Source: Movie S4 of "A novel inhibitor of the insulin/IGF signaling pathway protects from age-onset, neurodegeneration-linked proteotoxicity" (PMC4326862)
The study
The authors test NT219, a small-molecule inhibitor of insulin/IGF signalling, in human cells and in C. elegans that express aggregation-prone, disease-linked proteins. Knockdown of daf-2, the worm's only insulin/IGF receptor, by RNAi is used as a comparison treatment.

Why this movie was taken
It belongs to a set of four on crawling in old worms: polyQ0-YFP untreated, and polyQ35-YFP given vehicle, NT219 or daf-2 RNAi. This one shows the daf-2 RNAi group: worms at day 11, grown on daf-2 RNAi bacteria from hatching, expressing a 35-glutamine stretch fused to YFP in the body wall muscles. Single panel; several whole worms appear dark on a bright background, and no YFP signal is evident in the frames supplied. The main text does not identify the black block at the right edge or the small grey smudge. 60 frames, 640 by 480 pixels; frame interval, total duration and scale are not given, and no clock or scale bar is visible.

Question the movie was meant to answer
Do these 11-day-old worms crawl, and how much does each one move during the recording?

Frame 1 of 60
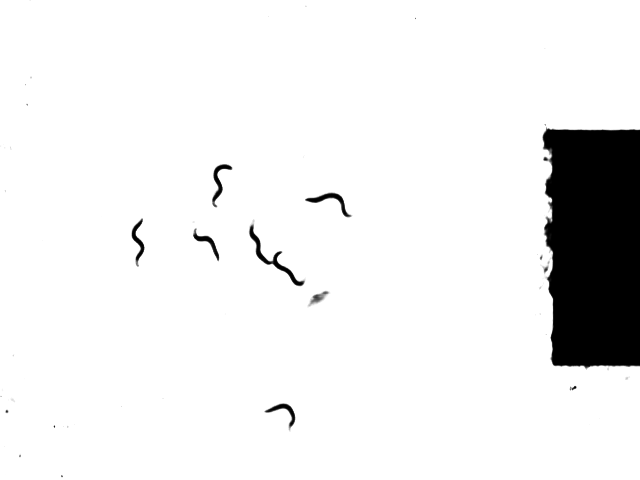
Seven adult worms lie on their sides, each a crawling machine driven by body wall muscle. In *C. elegans*, that muscle runs in dorsal and ventral strips; cholinergic motor neurons contract one side while GABA neurons relax the other, and alternating bends passed along the body push the animal against the surface. Here the muscle also carries Q35-YFP, which in other work aggregates progressively with age as protein quality control declines and movement fails. Knocking down daf-2 reduces insulin/IGF signalling, which is known to free DAF-16 and, with HSF-1, raise chaperones and other protective proteins. The experiment asks whether muscle spared in this way can still drive crawling at day 11.

At this moment most worms hold bends in opposite directions along the body, giving S-shaped postures, while the lowest animal is mainly hooked in one direction; two worms touch end to end. Such curves fit a working dorsoventral bending pattern, but a still posture cannot prove it, since an impaired worm can also rest bent. Heads and tails cannot be assigned reliably, and aggregates cannot be seen in these dark silhouettes. Only displacement and changing bends in later frames can show which animals crawl.

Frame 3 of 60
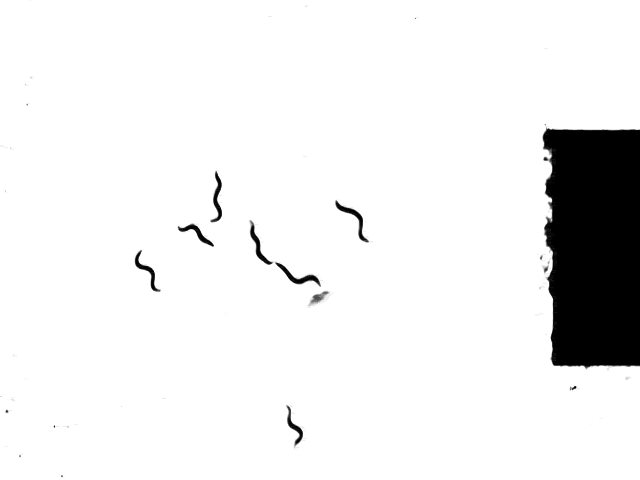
Six of the seven worms are crawling, so their neuromuscular circuit and Q35-bearing muscle can still generate propulsive waves at day 11. The lowest animal shows this best: its single hook was one phase of a wave, because that bend ends up near the trailing end while a new opposite bend forms ahead and the worm slides along its own curve. The bend passes backward along the body yet stays nearly fixed on the surface, as in low-slip crawling, where the agar resists sideways motion. The leftmost and rightmost worms advance by roughly half a body length or more, and the lower worm of the touching pair pulls clear as its hooked rear straightens.

Its partner barely shifts, apart from a small movement at one end; it may be pausing or impaired, and two frame steps cannot tell which. Sustained muscle function fits protection by reduced daf-2 signalling, but attributing it to the RNAi needs the vehicle group, and without a frame interval no speed can be given.

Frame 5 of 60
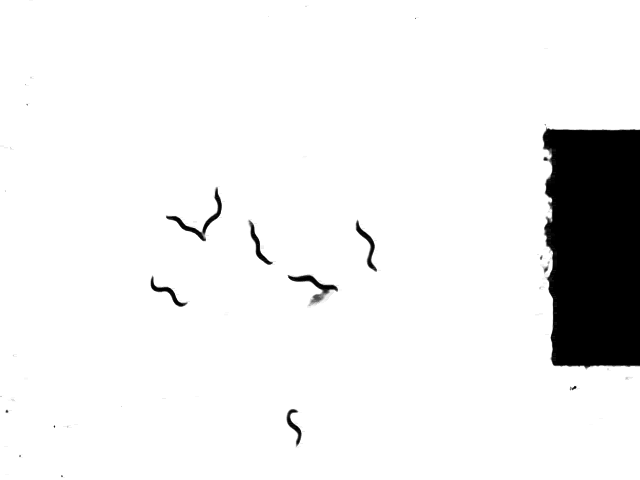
Six worms keep propelling themselves, so their wave generation is sustained rather than a brief twitch. The leftmost and rightmost worms slide steadily along curved tracks, and the worm freed from the touching pair advances past the smudge. Two upper neighbours also move: the one heading downward brings its leading end against the trailing end of the other, which is already travelling away, so that contact cannot have started its movement.

The lowest worm moves without getting far. It slides down by a fraction of a body length with a new bend at its lower end, then retraces upward and hooks its upper end, while the middle bend stays nearly fixed on the surface. That is probably a switch between forward and backward crawling, set in *C. elegans* by command interneurons, so low net displacement here need not mean weak muscle.

The pair's other worm holds the same posture throughout. Its neighbour's departure did not release it, but prolonged pausing and paralysis still look alike.

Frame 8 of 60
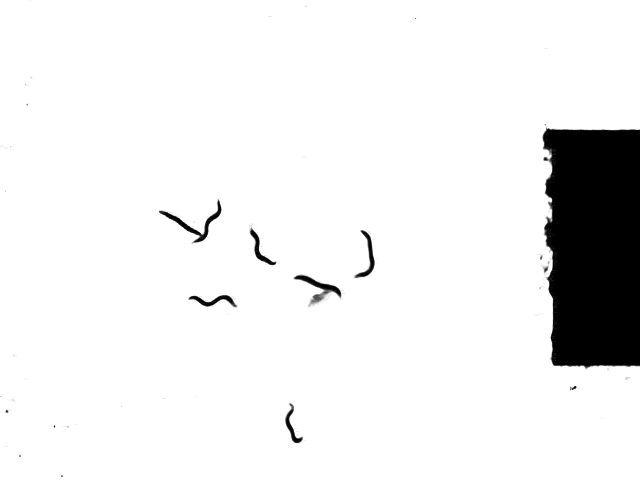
The worms now differ mainly in how they steer. The leftmost animal makes a sustained run, carrying about three bends and covering roughly a body length, so its muscle turns waves into efficient travel.

The lowest worm curls its lower end into a closed loop, then reopens close to where it began. A loop after its earlier retracing resembles a reversal followed by an omega turn, used by *C. elegans* to reorient; because the ends cannot be followed through the loop, a completed turn is unproven. Such tight folding requires strong one-sided contraction, which supports reorientation rather than weakness as the reason for its low displacement. The rightmost worm backs up slightly before bending its lower end sharply aside, and the one beside the smudge advances, then slips back a little.

Of the upper two, one slides its leading end past the other's rear, while that neighbour straightens and extends. The former partner of the pair deepens its bend and shifts one end slightly, so it is not fully paralysed, though it still barely travels.

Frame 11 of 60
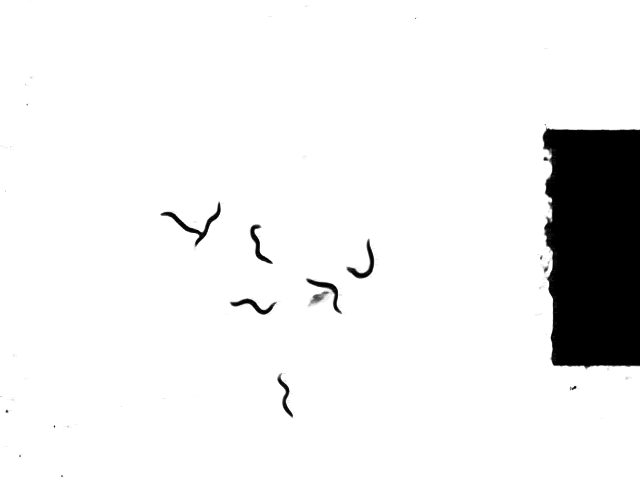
The lowest worm now turns its bending into travel: it climbs away from its reorientation site by more than half a body length, carrying a regular S-shaped wave. This supports the earlier view that its low displacement reflected a change of direction rather than weak muscle. It and the sustained runner nearly invert their curves from one frame to the next, and the runner advances about a third of a body length each time, close to half its wavelength. That match is what low-slip crawling predicts.

The worm beside the smudge resumes its advance, its body sliding around a sharp bend that stays nearly fixed on the surface. The rightmost worm moves more slowly, hooking its lower end upward.

The two upper worms stall in contact, moving mainly their free ends. The former partner also curls its upper end while its mid-body barely shifts. These may be head movements without a full propulsive wave, since head and body motor circuits are partly separate, but pausing and weakened body muscle remain alternatives.

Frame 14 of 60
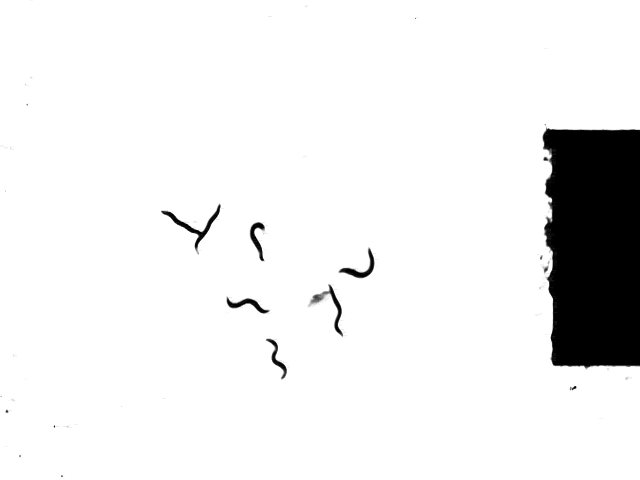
Two worms interrupt forward travel and back up, so the circuit that switches crawling direction is working as well as the muscle. The sustained runner advances a little farther, then slides back about a third of a body length, still carrying a full wave. The rightmost worm extends its leading end almost to the tail end of the worm beside the smudge, then withdraws slightly. Touch to the head evokes reversals in *C. elegans*, so contact may have prompted this, but the runner had no neighbour ahead and probably reversed spontaneously.

The lowest worm keeps climbing by most of a body length in near-even steps, so its wave generation is sustained after reorientation. The worm beside the smudge pulls its rear around the earlier bend and straightens onto a downward course, again with little sideways slip.

The former partner straightens its lower body and flexes its hooked upper end with little net travel. Its motion therefore reaches beyond the head without producing propulsion; the upper pair remains nearly stalled.

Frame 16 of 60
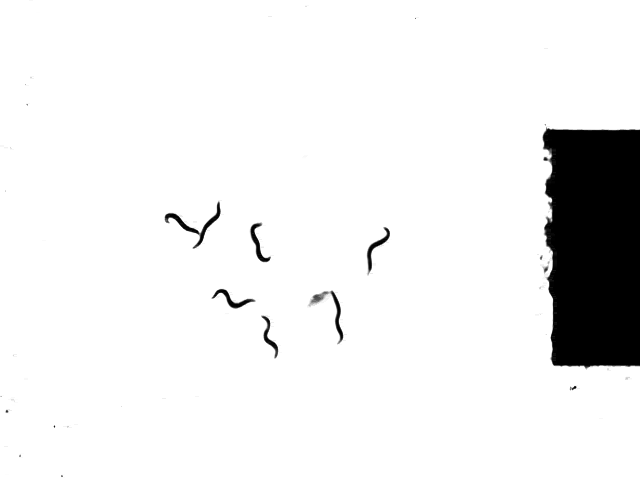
The rightmost worm turns its slight withdrawal into a sustained retreat, backing away from the worm beside the smudge by more than half a body length. Its former leading end now lies about where its main bend was, so the body follows its own curve and the wave evidently runs the other way. In *C. elegans*, separate A- and B-type motor neurons support backward and forward crawling; coordinated travel both ways suggests both outputs still work.

The former runner backs up another third of a body length, then stalls. The lowest worm inverts its curves, then restores nearly the starting posture about half a body length farther up. One wave cycle thus carries it roughly one wavelength, with little slip. The worm beside the smudge advances only slightly.

The former partner holds still, then opens its upper hook and bends its lower end. Muscle at both ends can contract, making complete paralysis less likely, but it still lacks propulsion. The upper pair mainly flexes its free ends.

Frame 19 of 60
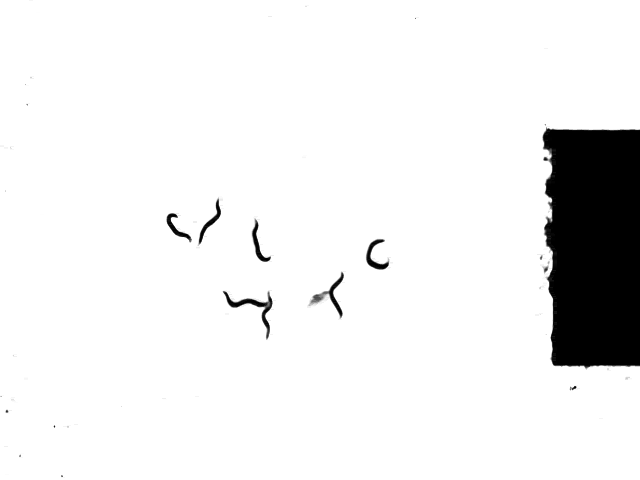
The rightmost worm ends its retreat by folding: its former leading end curls round and the whole body closes into a deep C, which it then holds. In *C. elegans*, long reversals often lead into a deep turn that reorients the head, so this is probably steering, with one side's muscle contracting along nearly the entire body. The leftmost of the upper pair does something similar, breaking contact as it folds into a tight hairpin and then reopening. It could therefore contract body muscle strongly despite its stall, which argues against weakness as the whole explanation.

The worm beside the smudge switches direction, sliding back by about half a body length around a bend that stays put. The lowest worm keeps climbing by a similar distance, while the former runner starts moving again until the two meet; any response to that contact is not yet visible.

The former partner opens its upper end but still barely travels, remaining the weakest crawler.

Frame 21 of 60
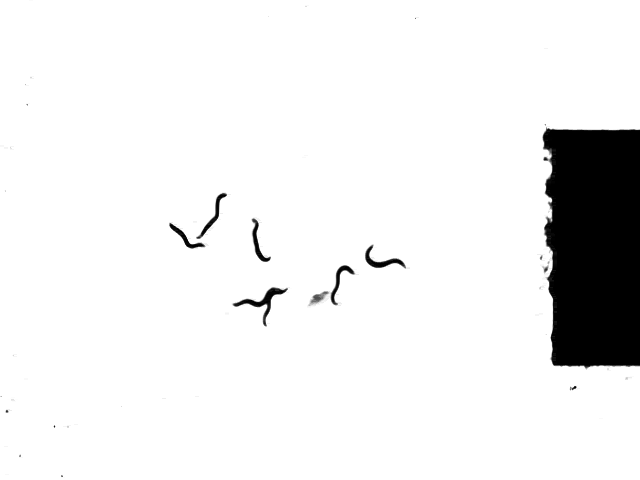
The rightmost worm turns its fold into a new run: its lower end extends outward while the rest of the body is drawn round the nearly fixed bend, so the C opens into an S. That end, which was probably leading before the retreat, now heads away from the worm beside the smudge. Reversal, deep bend and renewed crawling together strengthen the steering interpretation. The leftmost upper worm likewise slides out of its hairpin, its lower end passing just below its neighbour's lower tip; that neighbour creeps upward, probably backing, since its lower end led when it first came down. The pair's stall was therefore a pause rather than lost propulsion.

The climbing worm and former runner keep moving after contact. Both rear ends draw toward the junction, so neither backs away, and their front ends overlap and bend aside together. The contact may deflect them, though overlap hides which tip is whose. The worm beside the smudge continues its retreat as its upper end hooks over.

The former partner only flexes its upper tip slightly, so its lack of travel persists while its six neighbours move.

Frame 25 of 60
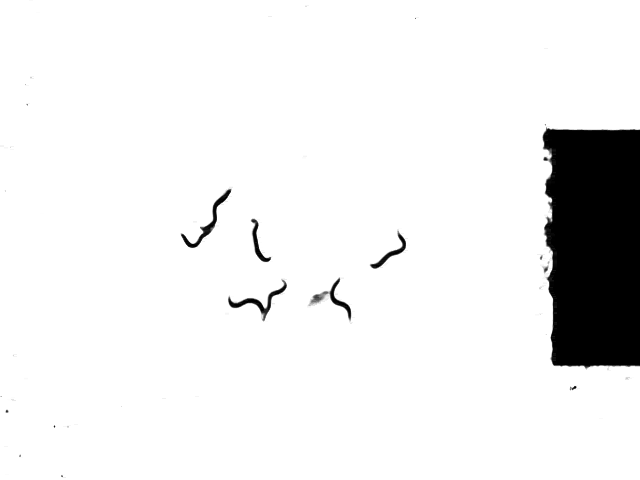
The contact between the former runner and the climbing worm now ends in retreat. The former runner draws its overlapped front back to the junction while its rear hooks upward, so two joined worms become separate arms of a V. Touch-evoked reversal is probable, though the delay after contact and the remaining overlap leave a spontaneous reversal possible. The climber advances, slips back, then bends its upper end, with little net travel.

The rightmost worm abandons its outward heading: it backs up about a fifth of a body length as its leading end curls upward, closes into a U, then pulls its rear round the bend and leaves along a new course. One-sided contraction thus passes smoothly back into a propulsive wave. The worm beside the smudge ends its retreat and slides nearly half a body length downward, again around an almost fixed bend.

The leftmost worm of the upper pair creeps forward until its leading end overlaps its neighbour's lower end; that neighbour shifts only slightly upward. The former partner straightens and rehooks its upper tip, still without propulsion.

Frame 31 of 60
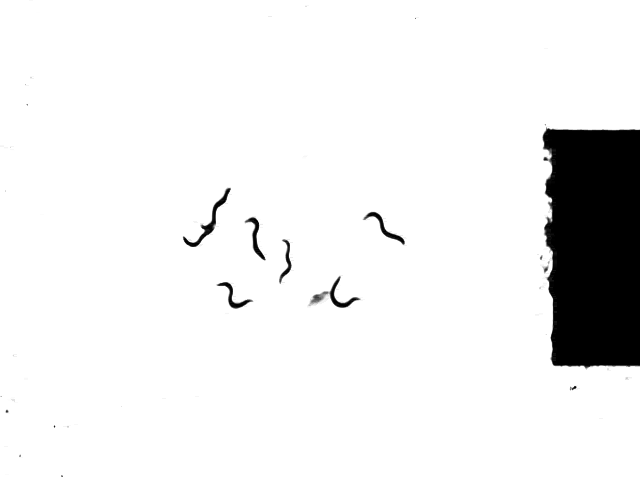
The two worms of the V part by crawling in different directions. The slimmer one on the upper arm, which its build identifies as the climber, carries an S-shaped wave upward for nearly a body length, in steps that shorten. The stouter former runner first stays near the junction, edging forward and back, then withdraws about a third of a body length as its bends deepen. This second retreat begins only after the two have separated, so touch does not readily explain it.

The rightmost worm steers again. After a short advance and slight backing, it folds its upper end over, then draws its rear round the bend and leaves on a course roughly at right angles to the old one. The worm beside the smudge backs up about a fifth of a body length, then returns with its lower end swung aside, so it changes heading with little net travel.

The upper pair barely moves, and the former partner again only flexes its ends. Because the pair crawled earlier, theirs is probably a pause. Strong *daf-2* mutants are lethargic on food, one allele moving only when touched (PMC4875951), so stillness alone does not measure Q35 muscle damage; RNAi may be milder.

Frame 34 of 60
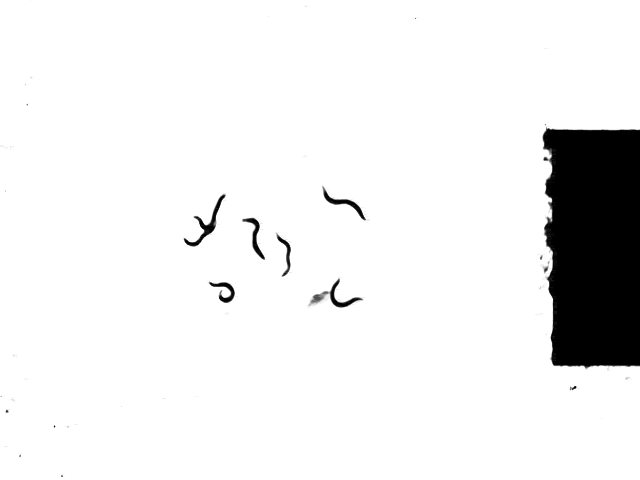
The former runner stops retreating and coils to reorient, so its withdrawal resembles the reversal that often precedes an omega turn in *C. elegans*. It first slides a little farther up and left, then its upper fold opens while its lower end curls into a nearly closed loop. That order suggests the lower end is the head and strong one-sided contraction is steering it, although a new heading is not yet visible.

The rightmost worm makes a sustained run, inverting its curves at each frame and covering about three quarters of a body length. This is efficient travel after repeated turns.

One of the upper pair ends its pause: its upper end draws down as a tip emerges at the crossing and hooks aside. The upper worm is probably advancing again with the lower end that led its first descent, pushing it past its neighbour, though overlap obscures which animal owns the tip.

The climber slows, mostly swinging its upper end sideways. The worm beside the smudge shifts forward and partly back, while the former partner again only flexes its upper tip.

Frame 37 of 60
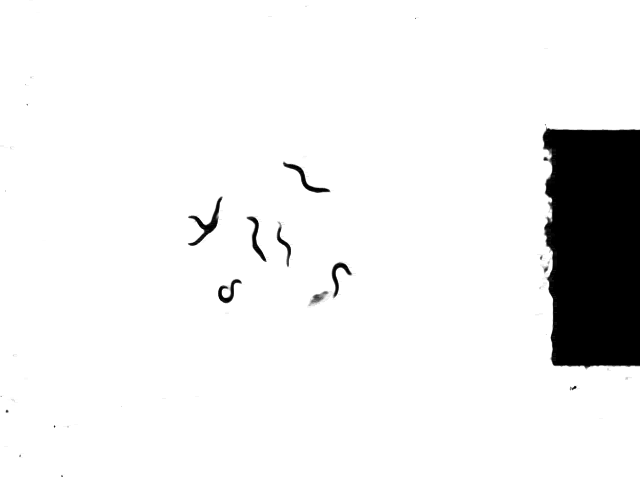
The former runner now starts to leave its fold, giving the first sign of a new heading. Its inner end uncurls, rises and points upward toward the centre, while the rest of the body is pulled round the same bend, so the arm that had trailed outside ends up curled into the loop. Withdrawal, deep fold and this outward slide resemble a reversal and omega turn, and suggest that the end now leading is the head. The worm is still tightly curled and has gained almost no ground, so the turn is not yet complete.

The rightmost worm sustains its run for about three quarters of a body length, regaining the same posture every second frame. The worm beside the smudge draws its rear round a nearly fixed bend, travels upward by roughly half a body length and hooks its upper end aside.

Of the climber and former partner, side by side in the centre, one creeps about a quarter of a body length upward as its curves change; the other mainly relaxes its hooked upper tip. The upper pair barely shifts, so activity still varies widely among these worms.

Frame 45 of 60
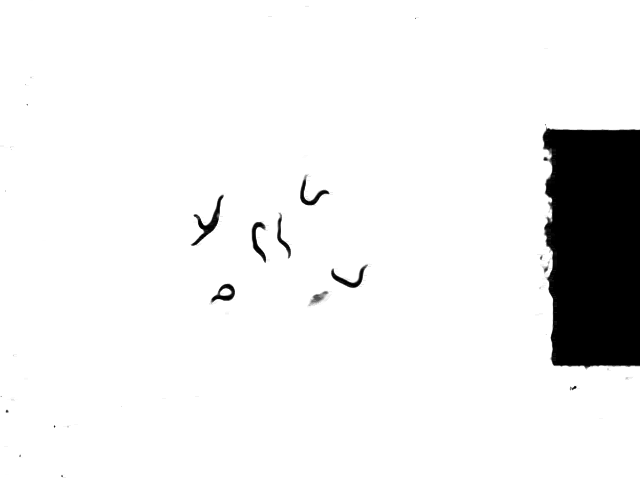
Reversing and reorienting dominate this interval, so several worms stay active with little net displacement. The former runner coils into a ring, opens to an S, then coils again almost on the spot. The exit it had begun is not sustained, and its head end is again uncertain. Its muscle still bends strongly, so repeated turning limits its travel.

The long-running worm, now uppermost, slows, then backs up about two thirds of a body length in two quick steps along its own curve. The worm beside the smudge slides about half a body length away, then its other end leads as the body is drawn round a deep bend onto a new course. This is probably a reversal followed by an omega turn.

In the centre, the left worm swings its upper end from one side to the other while its rear stays put, and its neighbour creeps upward. One tip in the upper pair withdraws and partly re-extends; neither worm leaves.

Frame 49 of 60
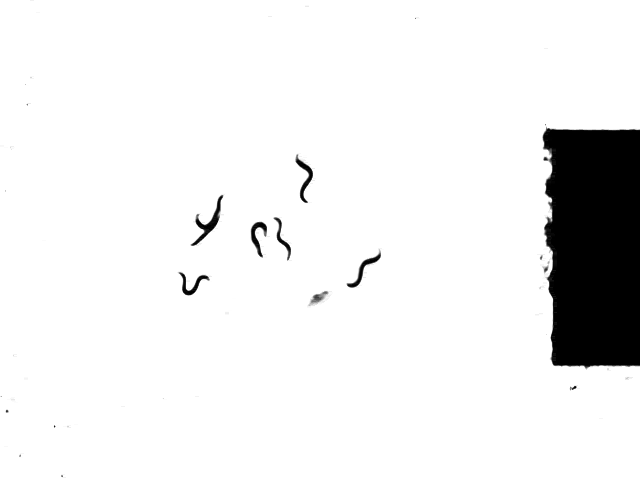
Three worms turn their bending back into travel, so the recent low displacement of the former runner and the uppermost worm came from turning and backing up, not from lost propulsion. The former runner uncoils and crawls outward by about half a body length, inverting its S and then restoring it, so one wave cycle again carries it about one wavelength; it then stops, still holding the wave. The uppermost worm first swings its leading end, then draws its rear round the bend and heads upward, probably resuming forward crawling after its retreat. The worm beside the smudge keeps the course set by its deep turn, its body unfolding into an S as the rear follows with little slip.

The other four flex without leaving. The central left worm tightens its upper hook and draws its rear up slightly; its neighbour bends more deeply, and one tip of the upper pair swings. Contraction persists in these animals, but pausing and weakened propulsion still cannot be separated.

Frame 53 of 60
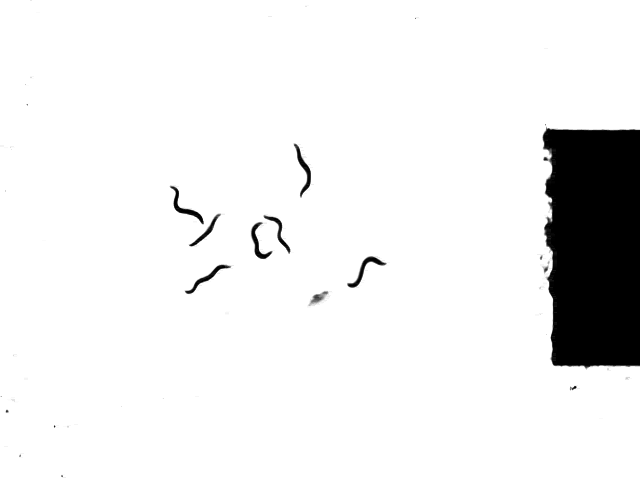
One of the two overlapping upper worms finally crawls away, so its long stall was a pause rather than lost propulsion, though the trigger is unknown. The tip hooked at the crossing reaches out to the left, and the long upper arm follows round the bend until the worm lies free in an S. This settles the ownership of that tip: it belonged to the departing animal. The worm left behind keeps nearly the same posture, so it may be quiescent or impaired.

The former runner, whose run had stopped, now heads back toward the centre, straightening its U and advancing about half a body length before slowing. The uppermost worm advances about a quarter, then slips partly back. The worm beside the smudge shifts forward and back, then swings its upper end aside.

The central left worm opens its hook as its lower end curls round, sliding slightly along its own curve, while its neighbour edges upward. Both retain some weak, coordinated movement, not merely twitching tips.

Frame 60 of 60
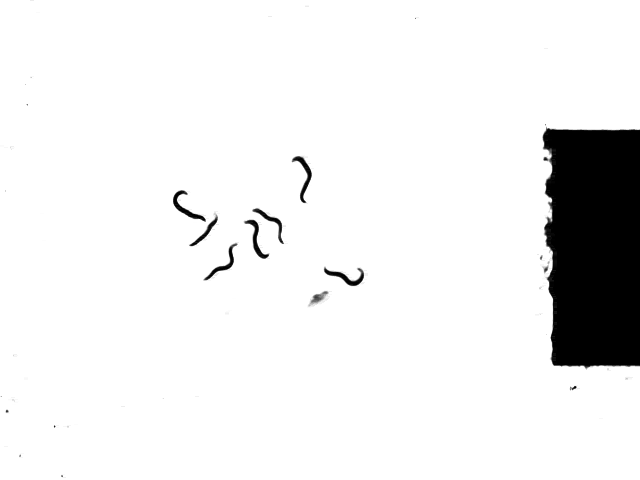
The worms end the recording still mixing travel, reversal and pausing, so their motor circuits and Q35-bearing muscle remain usable throughout. The worm beside the smudge switches its leading end and slides about half a body length leftward, its body drawn round a nearly fixed bend. The former runner creeps, then quickly hooks its front end upward and pulls its rear after it. The uppermost worm shuttles back and forth, inverting and restoring its curves with little net travel.

The recently freed worm slips back until its rear touches its old neighbour, then hooks its other end; the neighbour only flexes its upper tip. In the centre, the left worm reshapes from a C into an S almost in place, while its companion advances about a quarter of a body length.

Most of these day-11 animals therefore crawl, but unevenly. That fits protection by *daf-2* knockdown, since in the study's vehicle recording only one of seven worms travels, although one recording per group cannot prove it and aggregation itself remains unseen.

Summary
*C. elegans* crawls by passing dorsoventral bends along its body wall muscle, which here carries Q35-YFP, while motor circuits set direction. All seven day-11 worms bend, and six crawl clearly. By frame 3 they carry propulsive waves. By frames 11–16 the lowest worm climbs with little slip, advancing about one wavelength per wave cycle. From frames 14–19 others reverse, fold deeply and change heading, and by frame 21 the climber and the former leftmost runner overlap. They separate by frame 31, and their builds, one slim and one stouter, show which is which. Frames 34–45 show repeated coiling and turning, with much activity but little travel for several worms, although the rightmost makes a sustained run until about frame 39. Two upper worms stall together until one leaves by frame 53. The former partner of the touching pair stays near its starting place and mainly flexes. At frame 60 travel, reversal and pausing continue. Reduced *daf-2* signalling is known to raise protein quality control, which could preserve this muscle, but that protection is not itself visible.

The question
Yes, most of these worms crawl: six of seven. The lowest travels farthest, about four body lengths net (frames 1–60). The original leftmost worm ends just over one and a half body lengths from its start, after an outward run of about three and a half along its track (frames 1–12). The rightmost crawls far but finishes about 0.6 of a body length away (frames 1, 11, 37, 60), and the worm beside the smudge ends about one away. The upper pair moves intermittently, one ending about three quarters of a length away and the other close to its start, while the former partner shifts by little more than a tenth. In the vehicle recording, by contrast, only one of seven worms travels; the other six hold their places and at most flex an end. From first frame to last, worm silhouettes overlap by about 8% here and 79% there. This fits preserved movement under *daf-2* knockdown, but it is one recording per group, and without a scale or frame interval no speeds can be given.

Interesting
First, reversals and deep turns cancel much of the travel (frames 14–31, 37–60). Net displacement therefore underestimates muscle function. This is clearest for the rightmost worm, which slides roughly ten body lengths along its own track yet ends 0.6 from its start; the same measure gives under three for the former partner, much of it posture change. Separating path length, reversal rate and wave efficiency across all four groups would test this.

Second, the former partner bends at both ends and changes posture but gains almost no distance (frames 1, 11, 21, 60). It could have more mid-body aggregates, weakened motor output or *daf-2*-related quiescence; strong *daf-2* mutants are lethargic on food (PMC4875951). The behaviour is clear, but its cause is unknown. Gentle prodding, followed by YFP and muscle calcium imaging of the same worm, would help distinguish these.

Third, the worms end more closely grouped than they began, but almost entirely because the lowest one climbs inward (frames 1, 21, 60); the spread of the other six hardly changes. Food or chemical cues could have drawn that one worm, but a single animal's path could equally be chance, so confidence is low. Repeated recordings on uniform and patchy bacteria, with randomised starting positions, would test this.

